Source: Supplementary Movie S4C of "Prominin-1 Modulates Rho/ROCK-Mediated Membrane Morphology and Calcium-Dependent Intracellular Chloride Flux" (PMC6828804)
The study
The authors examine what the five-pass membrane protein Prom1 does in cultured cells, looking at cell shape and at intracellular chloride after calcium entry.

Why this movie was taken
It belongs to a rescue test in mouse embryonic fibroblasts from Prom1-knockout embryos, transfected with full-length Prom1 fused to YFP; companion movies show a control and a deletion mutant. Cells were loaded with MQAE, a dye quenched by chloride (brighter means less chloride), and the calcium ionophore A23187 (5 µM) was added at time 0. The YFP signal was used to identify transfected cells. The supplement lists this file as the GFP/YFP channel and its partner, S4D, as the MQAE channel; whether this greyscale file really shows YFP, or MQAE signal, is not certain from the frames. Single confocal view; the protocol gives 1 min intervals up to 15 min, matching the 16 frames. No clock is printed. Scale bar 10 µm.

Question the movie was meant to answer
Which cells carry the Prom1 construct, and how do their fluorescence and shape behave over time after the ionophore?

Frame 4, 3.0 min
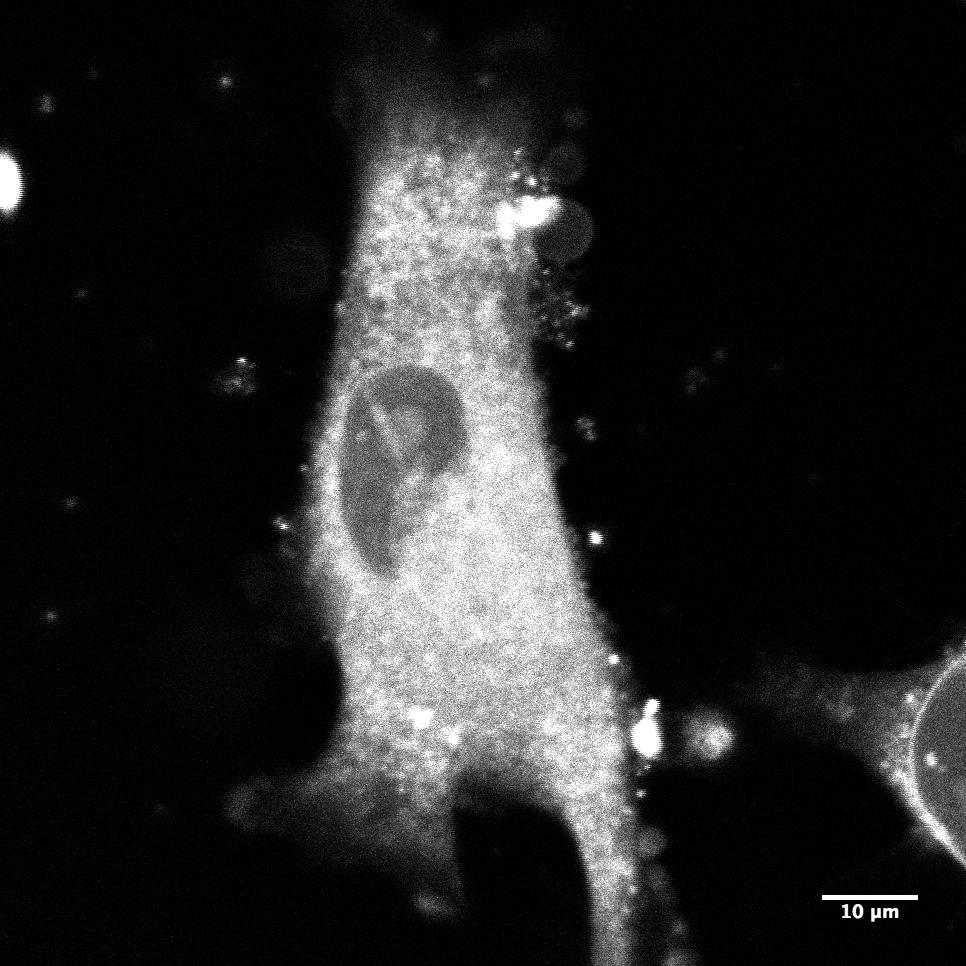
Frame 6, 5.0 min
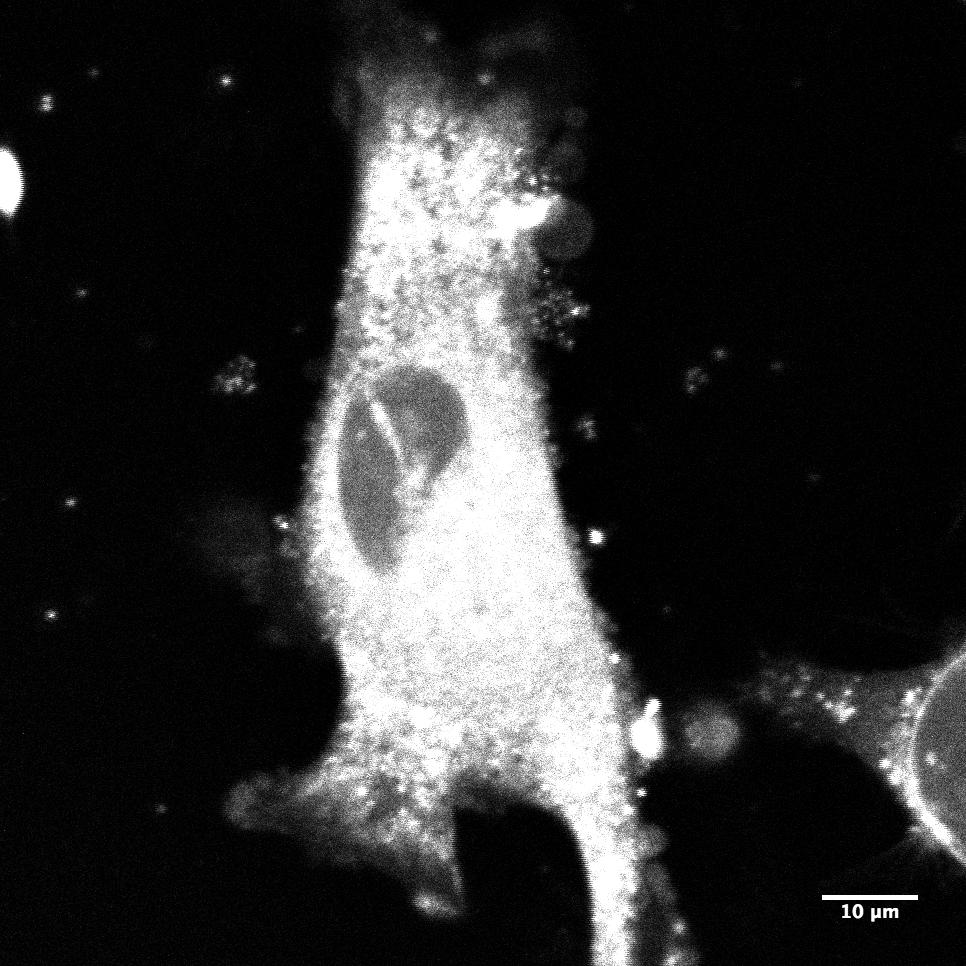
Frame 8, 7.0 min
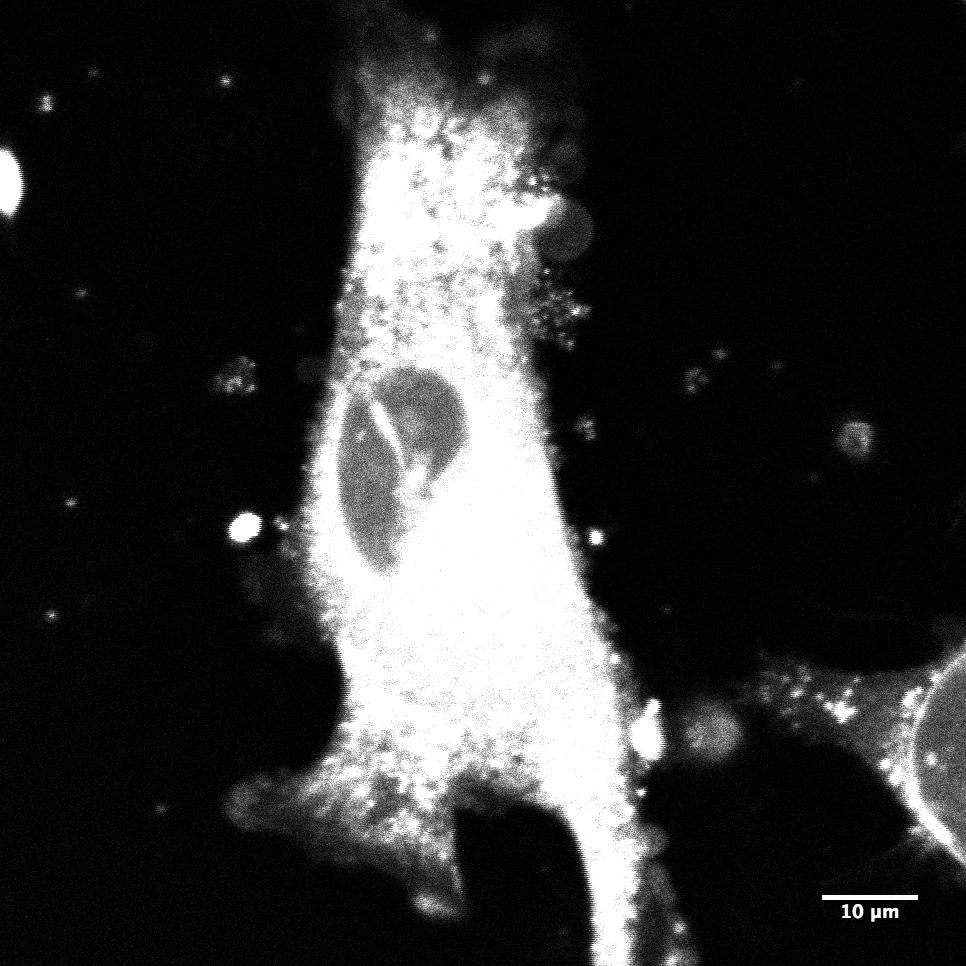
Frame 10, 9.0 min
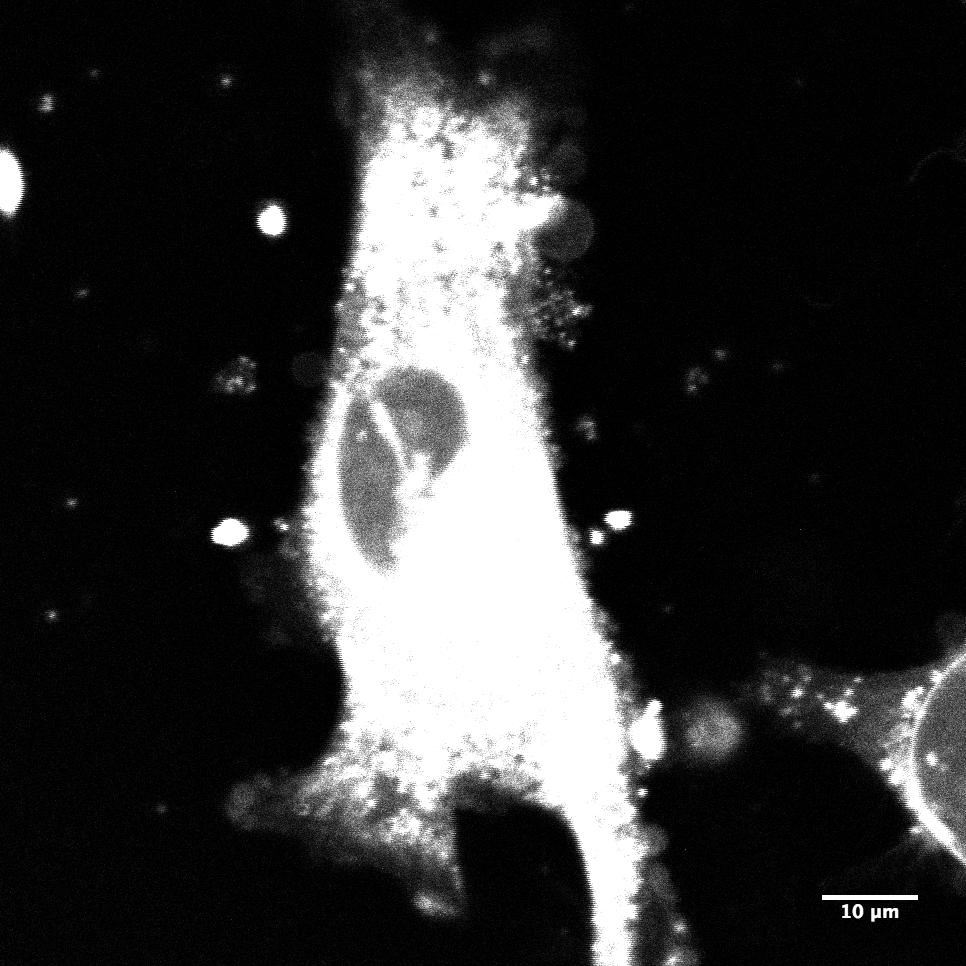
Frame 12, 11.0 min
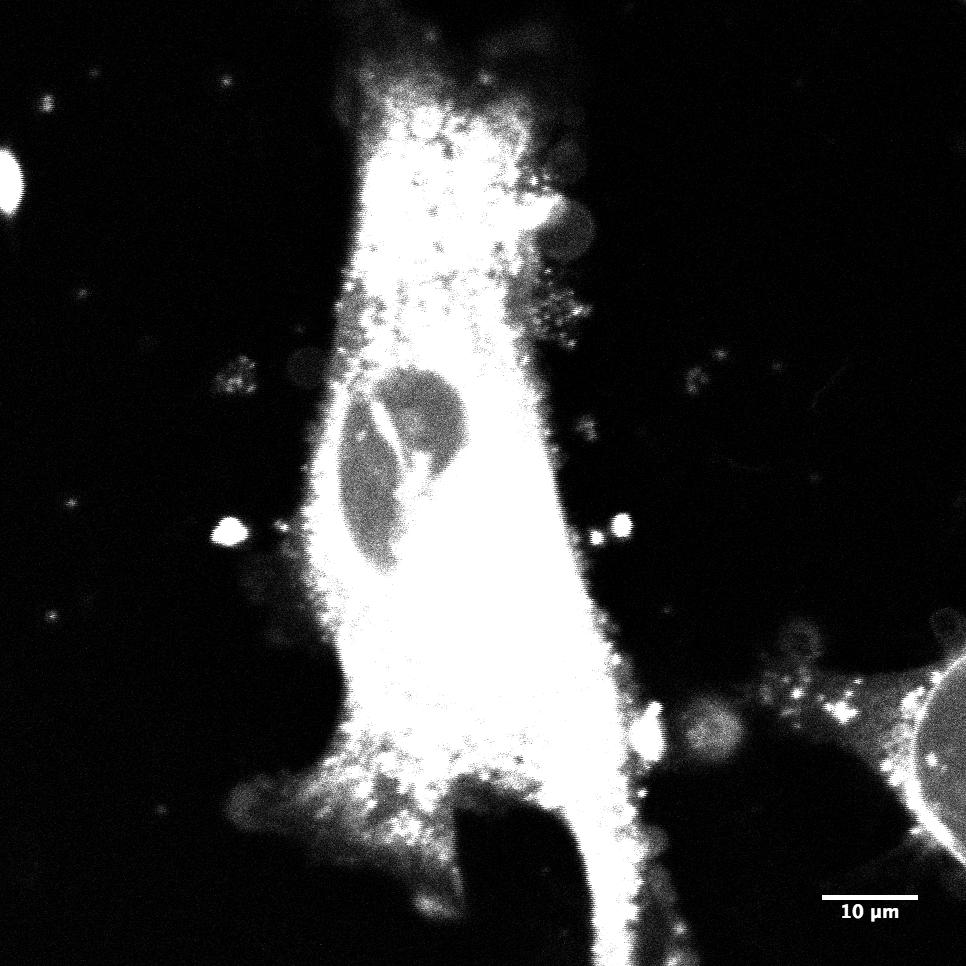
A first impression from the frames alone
The ionophore's own fluorescence may contribute to the MQAE-like rise. Frames: the brightening favours granular cytoplasm. The neighbour shows a bright nuclear rim and puncta, loose spheres are brighter at the rim than inside, and the nuclei lag. Established: A23187 is itself fluorescent under near-UV excitation with blue emission, near the MQAE range, and it partitions into membranes. Inference: slow uptake of A23187 into internal membranes would give this pattern with no change in chloride. The background does not consider this. Calcium-driven NAD(P)H autofluorescence is a weaker version of the same idea. The neighbour's smaller rise is not explained unless its lesser thickness or membrane content accounts for it.

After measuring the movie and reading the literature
Focus change inflates a chloride-dye rise
In this one movie the early brightening read as chloride leaving the cell is matched by the YFP channel during a change of focus, while a later rise in granules and cytoplasm is real but its cause, including the suggested glow of the ionophore itself, was not tested.

The deciding tests for ionophore glow could not be run: no movie here is listed as A23187 without MQAE or as a non-fluorescent analogue. The cause of the later rise therefore remains open.

The movie shows MQAE: Supplementary Fig. 7A displays the same cell in grey as MQAE and in green as Prom1-FL, so S4C and S4D appear exchanged in the movie list.

The first reader's pattern is partly real. At stable focus (frames 4-16) the neighbour's granules brighten (79 to about 200 above median) and its nuclear rim strengthens (88 to 123), while the main nucleus rises only about 1.2x and central cytoplasm clips. Other parts are weaker. The rim first appears in one step as the plane moves from the cell base to mid-nucleus. One of two spheres gains, the other stays flat after its jump; two of eight outside or edge sites clearly gain.

The YFP movie gives the best available control. From frame 1 to 4, YFP rises at least as much as MQAE in 5 of 5 regions in 2 cells (central cytoplasm 1.88 v 1.80). That early rise in this movie needs neither chloride change nor ionophore glow. The limits are clear: channels lie at different planes in frames 2-3, central MQAE was already partly clipped at frame 4, and YFP has slight chloride sensitivity. A later component of 1.23-1.75x in MQAE/YFP remains, and 13.5% of pixels saturate.

This does not generalise cleanly. In the second channel pair MQAE steps 2.67x while GFP falls, so focus is supported in 1 of 2 pairs. Large one-frame steps occur in 3 of 3 other MQAE movies, without proof of cause. The silent nucleus repeats in only 1 of 3: S3B shows it, S3A and S4A nuclei rise 3.3-3.9x.

Chloride loss remains possible: genotype and inhibitor effects and a plate-reader rise independent of focal plane favour it, and uniform ionophore glow does not predict them. But the medium holds about 136 mM chloride, and with in-cell constants of 2-40 per M the plotted mean near 5.8-fold would need complete loss of at least 120 mM. That is inference, since no calibration was made.

The nearest opened paper, PMC8481871, already reports drug fluorescence and quenching disturbing MQAE; only the A23187 case would be new, and it is untested. Verdict: observation partly confirmed, ionophore explanation undecided, focus and clipping the documented problems in this movie. Decisive test: A23187 on unloaded cells at fixed focus, with 4-bromo-A23187 alongside.

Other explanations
All probabilities are for a detectable contribution to the later rise.
1. A23187 fluorescence in membranes (about 25%; dominant below 10%). For: puncta and rim growth, sphere 1 and 2 of 8 outside/edge sites gaining beyond YFP; net nuclear change 0.96x in S3B. Against: sphere 2 flat; nuclei in S3A and S4A rise 3.3-3.9x; uniform uptake does not predict genotype and ROCK-inhibitor differences. Its optics are remembered knowledge; five searches found no source.
2. Chloride efflux with MQAE dequenching (about 45%). For: genotype and inhibitor dependence, plate reader, nucleus and cytoplasm rising together in S3A. Against as sole cause: the 'low-chloride' buffer holds about 136 mM chloride; a plotted mean near 5.8x (by eye) with in-cell KSV 2-40 per M needs at least about 120 mM lost completely. No KSV was measured in this paper, so this is inference.
3. MQAE redistribution into organelles, or continued loading (about 40%). For: puncta already present in S3A frame 1. Untested.
4. Calcium-driven NAD(P)H autofluorescence (about 10%): round puncta and a nuclear rim fit poorly; untested.
5. Cell rounding (about 15%): would raise YFP also; YFP is nearly flat after frame 4.

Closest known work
Nearest: PMC8481871 (opened in passages): transport-blocker fluorescence and blocker quenching modify MQAE lifetimes and prevent accurate chloride determination from standard calibration. Same: an added drug confounds MQAE. Differs: bumetanide, DIOA and TBOA, lifetime imaging, glia. Left as new: only the suggestion that A23187 does this, which is untested here.
PMC4148895 (opened in passages): single-signal probes cannot correct probe concentration or path length; in-cell KSV 2-40 per M. Same general weakness; no ionophore case.
PMC6828804 (source, opened in passages).
PMC5487341 (opened by keyword only): criticises calcium ionophores for another use; no match for ionophore fluorescence.
PMC4678706 (not opened; abstract only): MQAE in vomeronasal neurons.

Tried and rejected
File as YFP: rejected by Supplementary Fig. 7A. Rim appearance as staining: mostly a focus step, though later growth is real. Spheres and debris as dye sinks: mixed (1 of 2 spheres, 2 of 8 sites), so neither supported nor excluded. Silent nuclei as a general rule: rejected, 1 of 3 other movies. Focus as a general explanation: not supported, 1 of 2 pairs; the falling GFP in S4B is unexplained (bleaching, pH and leakage untested). Central cytoplasm fold: abandoned, clipped. Repeated frames: none, consecutive correlations 0.75-0.99 in the main movie. Literature on A23187 optics: five searches, no source.

